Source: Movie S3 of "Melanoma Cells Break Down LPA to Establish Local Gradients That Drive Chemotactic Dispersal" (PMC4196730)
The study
The authors film cultured human melanoma cells in a direct-viewing (Insall) chamber, in which two wells are joined by a bridge that allows diffusion but not flow, and test which signals influence how the cells move.

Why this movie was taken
To observe cells given an externally applied serum gradient, for comparison with cells in uniform serum. Cells were placed in the left well in medium without serum; the right well was filled with medium containing 10% fetal bovine serum. The movie caption says WM239A metastatic melanoma cells; the linked figure legend says WM1158 (2×10⁴ cells), so the line is uncertain. Time-lapse phase contrast, no fluorescent marker, single panel. The paper does not label the bright and dark vertical bands in this movie. Printed clock 0 to 73 hr, 74 frames, so about 1 h per frame. Scale bar 100 µm.

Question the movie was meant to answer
How do the cells move over time, and in which directions if any, when serum is supplied only from the right well?

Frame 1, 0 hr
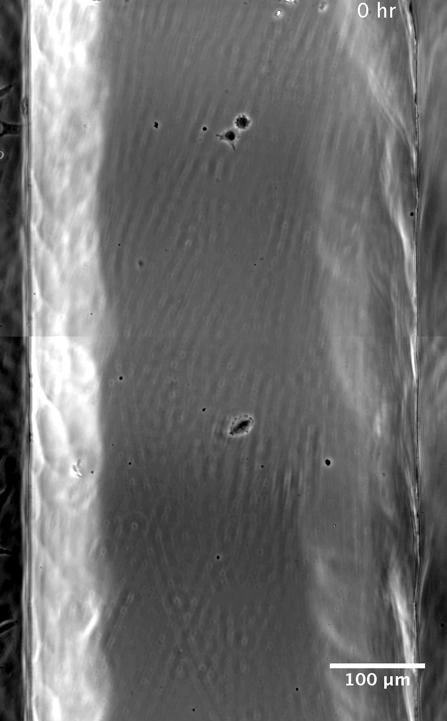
Human melanoma cells sit in a serum-free well on the left, separated from 10% serum on the right by a bridge that, by the scale bar, is about 400 µm wide. These cells crawl by pushing out actin-driven protrusions, gripping the substrate through adhesions and contracting the rear. Serum carries growth factors and bioactive lipids such as lysophosphatidic acid, which can stimulate motility, and also adhesion proteins. Proteins should diffuse across this distance within roughly an hour, so cells at the left edge would soon sense more serum on their bridge-facing side. If they read that difference, they should enter the bridge and persist rightward; if serum only raises motility, their paths should be more random. Cells may also break down or take up attractants, reshaping the gradient they sense.

At 0 hr the population has not invaded. Dark, spread cells with thin processes lie in the left well along the bridge margin, while the bridge holds only three obvious cells: a rounded one beside one with short processes, and an isolated oval one. These probably landed there during loading and are still attaching or spreading. The bright bands along the bridge edges are probably optical, so I do not read them as cell layers. One frame cannot yet show direction.

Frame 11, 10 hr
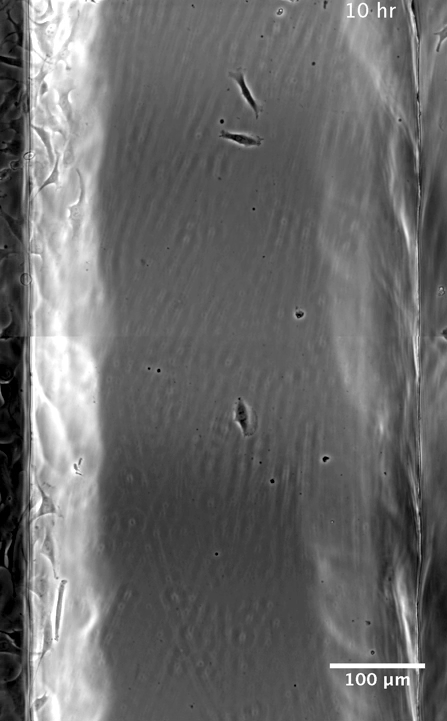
The melanoma cells have begun invading the bridge from the serum-free well. In the first hours one cell reaches a thin process over the margin without its body following; at about 5 hr a first whole cell lies across the upper margin, and from 7 hr several cross, extending broad fronts and trailing narrow tails. By 10 hr the foremost are roughly 50 µm in. That shape fits actin-driven protrusion at the front with slower rear release. Entry is densest in the upper part of the margin, with fewer cells lower down. The delay exceeds the expected diffusion time, so attachment or a slowly developing cue probably limits entry; in related work, higher levels of the serum lipid lysophosphatidic acid delay melanoma chemotaxis until cells break it down (PMC5665449).

The three bridge cells spread and elongated, supporting the attachment reading, but they mostly reoriented and shifted about 10–30 µm, with no consistent advance toward serum. The invaders' rightward movement therefore does not yet prove serum attraction: random spreading from a crowded well could start this way, and so could a gradient that is steeper near those cells.

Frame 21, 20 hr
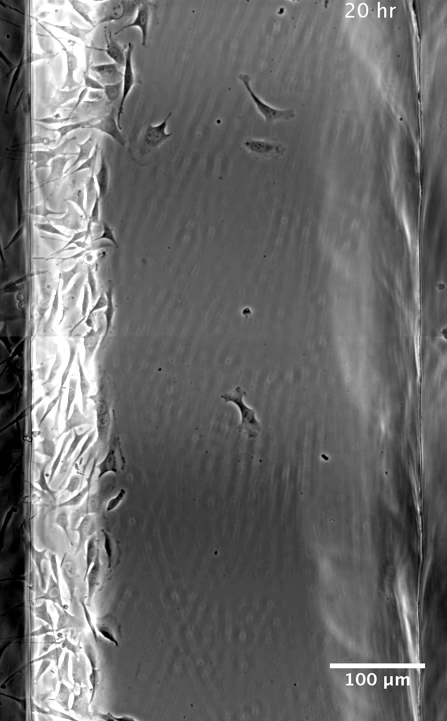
Invasion has turned from scattered entry into a broad collective front. Melanoma cells now pack the first 85 µm or so of the bridge along nearly its whole length, the lower part having caught up. They filled this strip within 10 h, too fast for division alone, so most must have crawled in from the well. The front gained roughly 35 µm, and several edge cells extend broad lamellae into open substrate.

One leader, apparently leaving the front at about 13 hr, reached some 140 µm by 17 hr. It then lengthened along the bridge, stalled and compacted, with its broad side now facing back toward the crowd. This one cell lost its heading while the group kept advancing, which may be loss of guidance or chance. Two upper bridge cells drifted about 20–25 µm toward serum, but the lower one only reshaped.

Crowding alone could drive this advance. Alternatively, the dense cells may deplete a serum attractant, steepening the gradient at their own edge; this movie cannot yet separate the two.

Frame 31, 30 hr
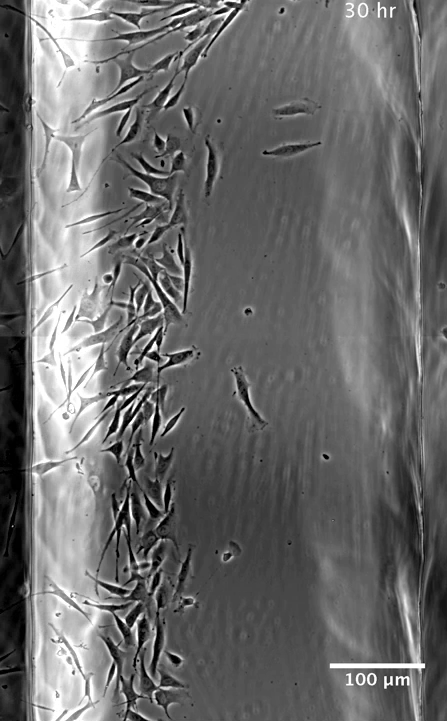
The melanoma cells now move as a travelling band. The front has advanced about 75 µm, to roughly 160 µm along most of the bridge and farther at the top, about twice the previous interval's speed. Meanwhile the strip nearest the well, packed at 20 hr, has thinned to scattered cells with long tails. Crowding pressure or random spreading should leave cells densest near their source, and simulated contact inhibition alone spreads cells without a leading wave (PMC4794234), so this weakens the crowding explanation.

The stalled leader was overtaken by about 22 hr. Ahead of the band, one upper cell advanced some 65 µm by 25 hr, then lost about half of that; its neighbour gained about 30 µm, and the lower cell mainly elongated. A small cell broke from the lower front at about 27 hr and crawled on, some 60 µm toward serum between 26 and 30 hr. Guidance ahead is therefore uneven, where an imposed serum gradient alone might guide cells more consistently. The dense band probably depletes an attractant locally, steepening the gradient at its front, but no attractant is measured here. Occasional rounded cells may be dividing, but the emptying rear shows that migration dominates.

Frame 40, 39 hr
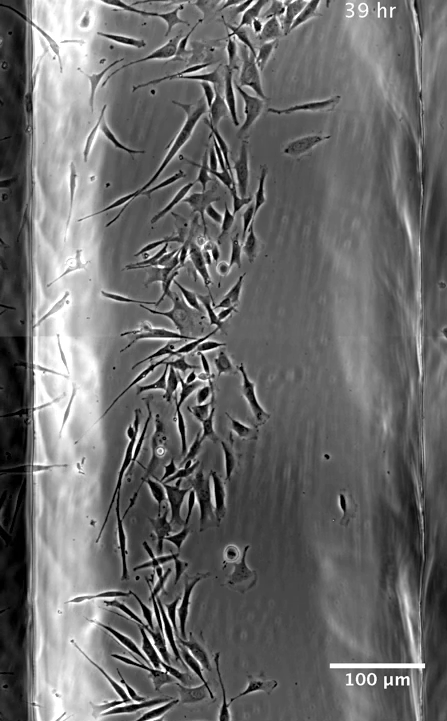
The melanoma cells continue toward serum as a band, with most of the strip near the well left sparsely occupied. The front has advanced up to about 75 µm in the upper half, to some 240 µm and farther at the very top, but only about 35–40 µm across much of the lower half, where the band is thinner. Local cell density may set how steep a self-made gradient becomes, though density and speed could share another cause. Many rear cells trail long processes behind forward-pointing bodies, consistent with slow tail release.

One small cell, probably the one that had broken from the lower front, turns back to touch it at about 32 hr, then crawls some 120 µm toward serum from 33 to 39 hr, about 20 µm/h and faster than the band. Some serum cue may still guide cells ahead of the group, though one path could also be chance persistence. The three original bridge cells advance only about 5–15 µm as the band draws up to them, still suggesting weak guidance for most cells ahead. A newly rounded cell near the lower front may be entering mitosis.

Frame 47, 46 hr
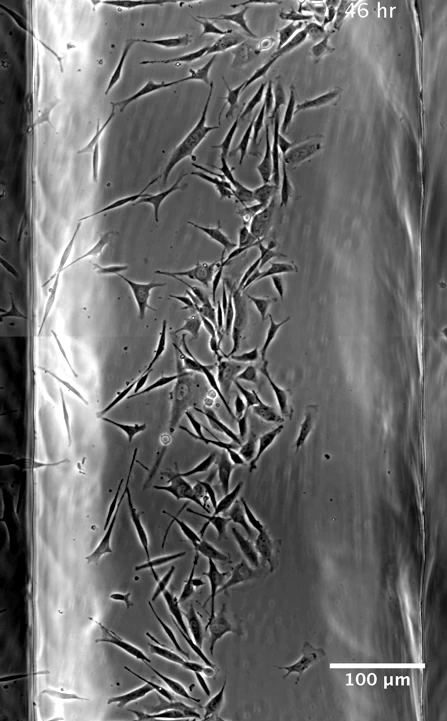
The melanoma band keeps moving toward serum but evens out. Its upper front gains only about 30 µm, to roughly 270 µm, while much of the lower half gains 45–55 µm and nearly catches up; the lowest stretch holds near 200 µm. Faster advance in the thinner part weakens my suggestion that local density sets front speed.

The lone forward runner turned back: from 40 to 44 hr it retreated some 55 µm, then crawled along the bridge and now lies just ahead of the band. Its earlier run therefore looks more like chance persistence than steady guidance. The two upper bridge cells barely moved as the band reached them, although a lower cell ahead advanced about 40–50 µm, so guidance ahead is inconsistent rather than absent. A self-made gradient, sharp at the band and shallow beyond, would fit.

The cell rounded near the lower front at 39 hr is two cells by 40 hr, and they separate and spread by 41 hr. Within the band, another cell round at 45 hr is a bright pair at 46 hr, consistent with division. Proliferation probably adds cells as stragglers drop behind.

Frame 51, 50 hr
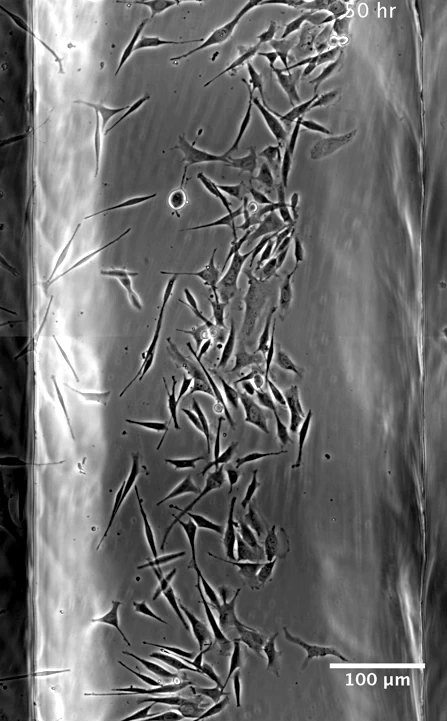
Division now visibly replenishes the melanoma band as it crawls on toward serum. At the leading edge, a bright pair at 47 hr becomes two compact cells by 48 hr, which then spread among the front cells. In the sparse strip behind, a branched cell rounds up at 48 hr, is two cells at 49 hr and has respread by 50 hr. Division there suggests that rear cells are not fully starved of growth support, although they may have committed to the cycle earlier.

The front gains unevenly, roughly 10–40 µm in 4 h, close to its previous pace, while the rear stays sparse. A large flat cell loses its roughly 80 µm tail between 47 and 48 hr and then moves forward, fitting slow adhesion followed by sudden rear release.

The former runner drifts along the bridge and slightly backward until the front absorbs it. The isolated lower cell elongates but gains only about 15 µm. Guidance beyond the band still looks weak, though an upper flat cell gained about 30 µm.

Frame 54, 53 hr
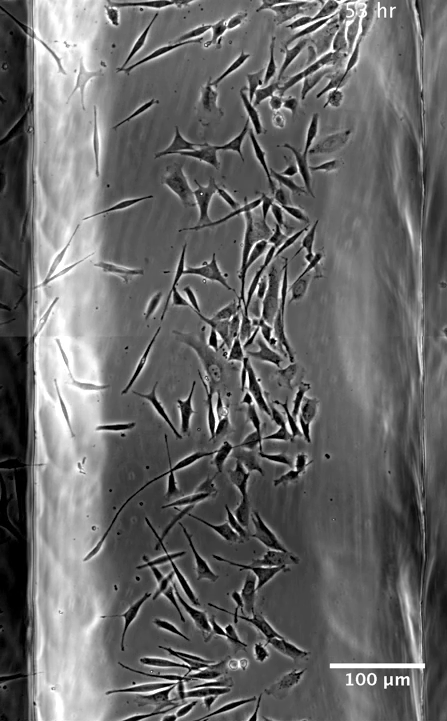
The melanoma band keeps creeping toward serum, and a straggler now catches it up. The front gains only about 10–30 µm, reaching roughly 275–300 µm along most of the bridge, while the strip nearest the well stays sparse. An elongated rear cell moves its body some 70–80 µm into the band, drawing out a long trailing process. By 51 hr a second, spindle-shaped cell can be made out along the end of that process; it stays near the original well, so the unusually long tail is partly this neighbour. The straggler's front still outpaces its rear release, and its directed run shows that cells left behind are not all immobile or without guidance, though one path could be chance.

Ahead of the band, the isolated lower cell contracts, slides along the bridge and retreats about 30 µm until the front meets it, and the upper flat cell stalls. Both fit weak guidance beyond a locally steepened gradient.

At the band's rear edge, the cell rounded at 50 hr is a bright pair by 52 hr, and both daughters have flattened by 53 hr, so division still adds cells there.

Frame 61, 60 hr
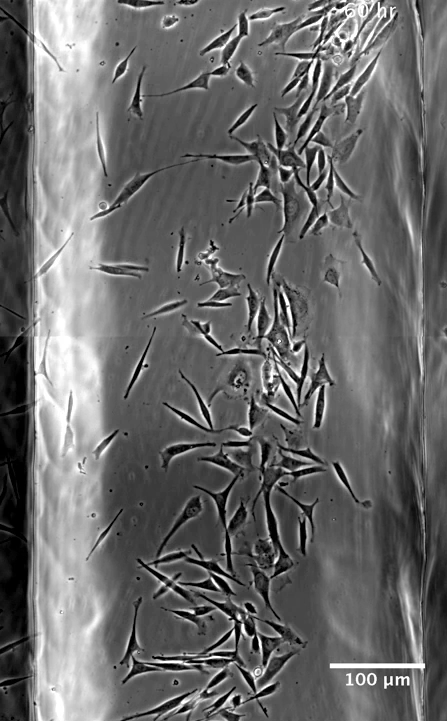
The melanoma band is slowing as it nears the serum well. In 7 h its uppermost part gains about 30 µm, much of the rest only 10–20 µm, and the lowest stretch almost nothing. A gap also opens between its upper and middle groups. Higher serum near the source may saturate receptors or outpace local depletion, or the attractant may be running down; the movie cannot distinguish these.

One cell rounds up, leaves the lower-middle front and advances about 40 µm by 56 hr, then elongates and nearly stalls, again suggesting weak guidance ahead. Behind the upper band, a cell turns back toward the original well, its leading end moving about 30 µm between 58 and 60 hr with its tail trailing toward serum. That could fit a directionless zone behind the band, but one reversal may be chance.

The backtracking cell meets the daughters of another division: a spindle-shaped straggler near the original well rounds up and is two cells at 59 hr, and one daughter has respread by 60 hr alongside the backtracker's leading end. So cells far behind the front still divide. At the band's rear, one cell blebs at 60 hr, possibly dying.

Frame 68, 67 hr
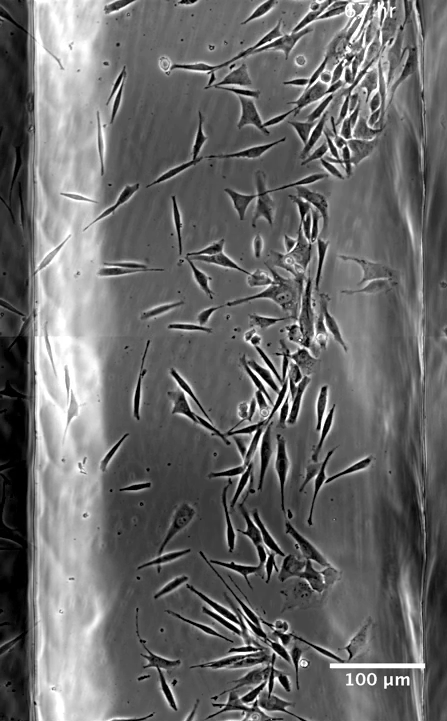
The melanoma band stays uneven as its top reaches the serum side. The uppermost group gains another 20–25 µm to the far edge and packs tightly there, ending well ahead of the cells below it, with only a few cells linking the two. The middle front gains little, and its upper cells line up along the bridge. Their forward cue may have flattened, although cell-cell alignment could contribute.

Lower down, broad-fronted cells lead an advance of about 40 µm, so the slowdown is not uniform. One cell leaves the lowest group and covers about 60 µm from 61 to 67 hr, whereas its group hardly moves. The lower-middle cell that had moved ahead rounds up at 61 hr, then stretches out again toward serum, holding its ground while its leading end gains some 30 µm by 67 hr. Guidance ahead of the band looks inconsistent rather than absent.

The cell that had crawled backward stalls, then divides at 66 hr without fully retracting its long processes. By 67 hr the daughters have spread along that line, one toward each well. Its backward run was therefore brief, giving little support for a directionless zone.

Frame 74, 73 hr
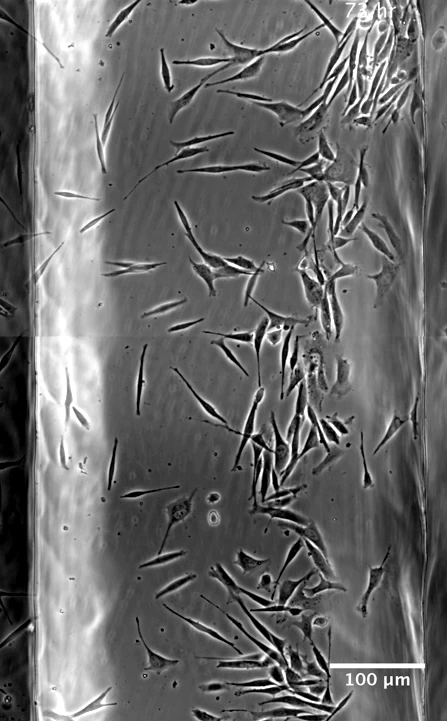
The melanoma band finishes still moving toward serum, but in patches. The middle front gains about 15–35 µm, most in its upper part, where it nearly catches the flat cells ahead, and the lowest group resumes with about 30 µm, so its earlier halt was temporary. The stretch between them hardly advances. The upper group packs against the far edge while its trailing cells join the middle group. Cells crossed the opposite edge readily, so the edge may not be a barrier; a flattened cue there could also stop them.

Guidance ahead remains mixed: a lower-middle cell reaches the serum-side edge, whereas the lower runner slides some 60 µm along the bridge and then stalls. In the front, a large flat cell withdraws its long tail by 68 hr, then also travels mostly sideways. Several stragglers near the original well barely shift, fitting a rear with little directional cue.

Over 73 h, sustained forward movement with an emptied rear favours a self-made gradient over crowding. The paper's uniform-serum movie, where a similar band crosses and empties its rear, points the same way.

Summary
Melanoma cells crawl by extending actin-driven protrusions, adhering and then releasing the rear; serum supplies motility-promoting factors. At 0 hr the bridge held only three obvious cells, probably left by loading. A first whole cell lay across the margin of the serum-free well at about 5 hr and several crossed from 7 hr; by 20 hr they packed the first 85 µm. By 30 hr the population had become a travelling band, its front near 160 µm and the strip behind thinning. The upper front reached about 240 µm at 39 hr and 270 µm at 46 hr, as much of the lower half caught up. Isolated cells ahead advanced, stalled or turned back. Divisions added cells at the front and in the sparse rear, but the emptying wake shows that migration dominated. The front slowed from about 7–8 µm/h at 20–30 hr to about 3 µm/h after 53 hr and became patchy; the upper group reached the far edge by about 67 hr, while other groups were still advancing at 73 hr. Local depletion of an attractant probably steepens the gradient at the band, but no attractant was measured.

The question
The movie answers this partly. It clearly shows net movement toward the serum well: the bridge is nearly empty at 0 hr, a band has formed by 30 hr, and it lies progressively closer to serum at 46, 60 and 73 hr. Forward travel with a thinning rear is hard to explain by crowding or random spreading alone. By itself this movie cannot name the cause, because cells were loaded only on the left, so open space and serum lie in the same direction. The paper's other movies help. With serum in both wells (Movie S1), a similar band crosses at least as fast and empties its rear, so an imposed gradient is not needed; with the LPA inhibitor Ki16425 (Movie S4, right), few cells advance. This favours a gradient of lysophosphatidic acid (LPA) sharpened by the cells. Later work shows that melanoma cells break LPA down and need this for outward chemotaxis (PMC5665449).

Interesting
Lone cells ahead of the band are poorly guided. One ran about 120 µm toward serum by 39 hr, then retreated about 55 µm; a few others kept advancing. The gradient there may be shallow, or these runs were chance. Confidence is moderate, as few cells are isolated. Tracking sparse and dense cultures in identical serum gradients would test it.

Stragglers persist and divide in the wake (divisions near 49, 59 and 66 hr). The band may remove guidance cues while leaving enough growth support, or these cells had already committed to division. The divisions are clear; the explanation is not. Cell-cycle reporters and assays of conditioned medium could separate these.

Large, flat cells travel among slender ones, one dragging a tail of about 80 µm until it released near 48 hr. They may be polyploid, senescent or more adhesive, and could slow or split the front. The shapes are clear; their identity is a guess. DNA-content and senescence staining, with tracking by cell size, would test it.

